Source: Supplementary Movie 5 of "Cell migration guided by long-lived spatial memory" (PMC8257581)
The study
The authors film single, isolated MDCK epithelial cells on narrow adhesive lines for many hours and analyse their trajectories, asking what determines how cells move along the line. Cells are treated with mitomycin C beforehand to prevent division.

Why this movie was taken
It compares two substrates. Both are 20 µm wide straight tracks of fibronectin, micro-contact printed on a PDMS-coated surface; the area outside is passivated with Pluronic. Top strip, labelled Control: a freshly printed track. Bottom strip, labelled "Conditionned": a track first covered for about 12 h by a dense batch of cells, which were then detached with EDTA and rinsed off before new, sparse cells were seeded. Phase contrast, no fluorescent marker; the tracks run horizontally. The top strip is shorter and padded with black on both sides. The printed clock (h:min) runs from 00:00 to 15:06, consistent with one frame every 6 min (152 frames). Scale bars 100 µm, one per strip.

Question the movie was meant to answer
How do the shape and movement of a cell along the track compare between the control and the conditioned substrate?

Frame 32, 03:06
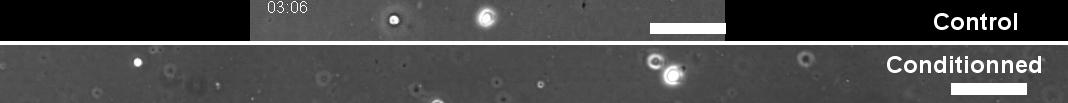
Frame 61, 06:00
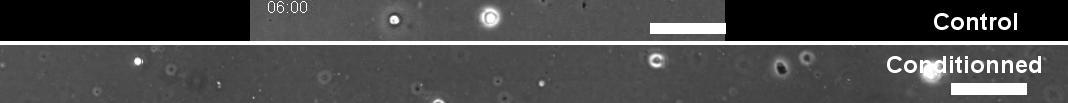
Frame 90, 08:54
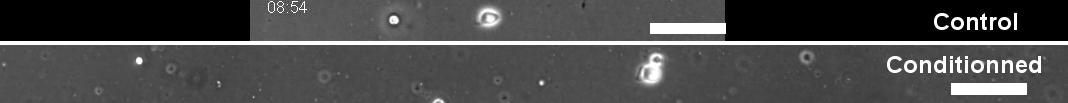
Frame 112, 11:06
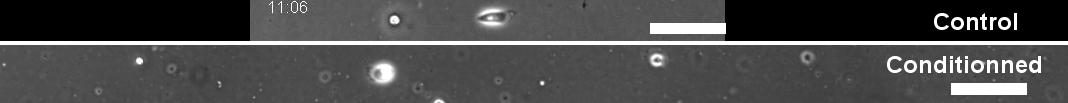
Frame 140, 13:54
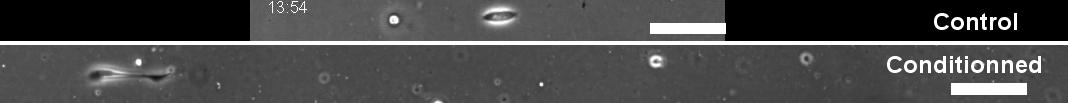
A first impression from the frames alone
Conditioning goes with longer directional runs, not higher top speed, including on track this cell had not visited. Seen: both cells peak near 3 µm/min when compact. The control cell turns more than twenty times within about 50 µm. The conditioned-track cell covers about 1.3 mm with two reversals, and passes its own earlier limit on the far side of its rounded neighbour (after about 10:00) without slowing. Inference: the motility machinery is intact in both, and what differs is how long polarity lasts. This favours a cue left by earlier cells over the cell's own footprint. With one cell per track, cell-to-cell variability remains possible.

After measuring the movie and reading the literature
Used tracks give longer runs, as paper reports
One cell on a track previously covered by other cells ran more than a millimetre with only two turns, while one cell on a fresh track turned about thirty times within 50 µm at similar momentary bursts; this is the source paper's own main result, and across its many cells speed was higher as well.

Limits first. The movie holds one control cell and one conditioned cell. The tests that would show cause (many cells, removal or blocking of the deposits, medium alone on film) cannot be run on it; the paper did several of them.

Seen. The two cells differ in how far they go before turning. The control cell stays within 51 µm and makes 31 turns in 15 h, 28 after frame 32; its median run is 43 µm. The conditioned-track cell spans about 1.27 mm with two reversals, frames 21 and 65. Single-frame bursts are alike: 95th percentiles 3.16 and 3.24 µm/min. Over longer windows the conditioned cell is faster: 18-min maximum 3.68 against 2.65, compact median step 2.75 against 1.84 µm/min, partly because control runs are short. 'Not higher top speed' therefore holds for momentary bursts only.

New ground. The cell crosses its earlier left limit at 09:24 and for three hours keeps the speed it had on revisited track, 2.73 against 2.77 µm/min. But two of four segments on new ground were slower, 2.00 and 1.35 µm/min. One fast leg by one cell suggests, and does not show, that it did not need its own footprint.

Meaning. The paper supplies the population: greater displacement and persistence on conditioned tracks, no effect of medium alone, deposited fibronectin and laminin. It also reports higher instantaneous speed, more early spreading and doubled tension, so 'persistence and not speed' is too narrow; the fastest cells overlap. The exact cue is open, since depleting cell-made fibronectin did not stop oscillations. In the same control cell, followed in Movie 2, runs lengthen several-fold over 67 h without faster running (rescaled, crude tracker), which fits turns set by territory.

Cautions. The strips are probably from separate experiments: the control matches Fig. 1c, done in plastic dishes, and the conditioned cell Fig. 2b, done in 6-well plates. The top strip is the Movie 2 file, not Movie 1, and Movie 2's scale bar appears two-fold wrong. Fig. 2b shows this cell turning at about 31 h where it had turned at 6.4 h, so that reversal may mark a fixed boundary (inference).

Verdict. The contrast in run length is real and is what the movie was made to show. It is reported, plotted and explained in the paper with hundreds of trajectories. Little is added.

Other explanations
1. Cell-to-cell variability: for this pair (1 vs 1) it cannot be excluded. As the general cause about 5%, given the paper's populations; Supp. Fig. 13b does contain a few far-moving control cells.
2. Different preparations: Methods give plastic dishes for Fig. 1 experiments and 6-well plates for the others. The control strip matches the Fig. 1c cell and the conditioned strip Fig. 2b, so the pair is probably not side by side. Not testable in the movie.
3. Conditioning mainly raises adhesion, traction and speed, and longer runs follow: about 20% as a contributor. For: tension and speed rise in the paper; all windows longer than one frame are faster here. Against: single-step bursts overlap; in the one control cell, longer runs come without higher speed.
4. Soluble factors or medium adsorption: disfavoured by the paper's medium-only control (p = 0.89).
5. Drift or duplicated frames: excluded. Static particles stay put and no consecutive frames are identical. The flash in frame 10 and doubled label in frame 117 do not matter.

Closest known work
Nearest opened: PMC8257581 (the source), same cells, same movie, same conclusion in populations; it also reports faster instantaneous speed. Left as new: only the within-cell comparison of one conditioned cell on revisited and new ground, which is mixed (2 of 4 segments fast).
PMC11062138 (opened passages): review of 1D migration restating the footprint memory; says it depends on secreting lines and low initial coating, and that short lanes give similar turn-backs.
PMC5695906 (opened passages): fly hemocytes use self-made laminin for protrusion persistence and also speed; in vivo and autocrine, not conditioned tracks.
Perez Ipiña et al., secreted-footprint model (PMC11145245): cited by the review, not in the open collection, not read.

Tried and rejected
Drift, frame duplication and the flash frame as causes of apparent motion. A general claim that the cell never slows on new track: rejected, 2 of 4 segments were slower. Equal top speed at windows beyond one frame: rejected. Movie 4 tracking jumped between objects and was discarded; Movie 1 turns are segmentation noise of a long spreading cell. Absolute speeds from Movie 2's own scale bar rejected as two-fold too high. Searches for an independent conditioned-track study found none closer than the source.

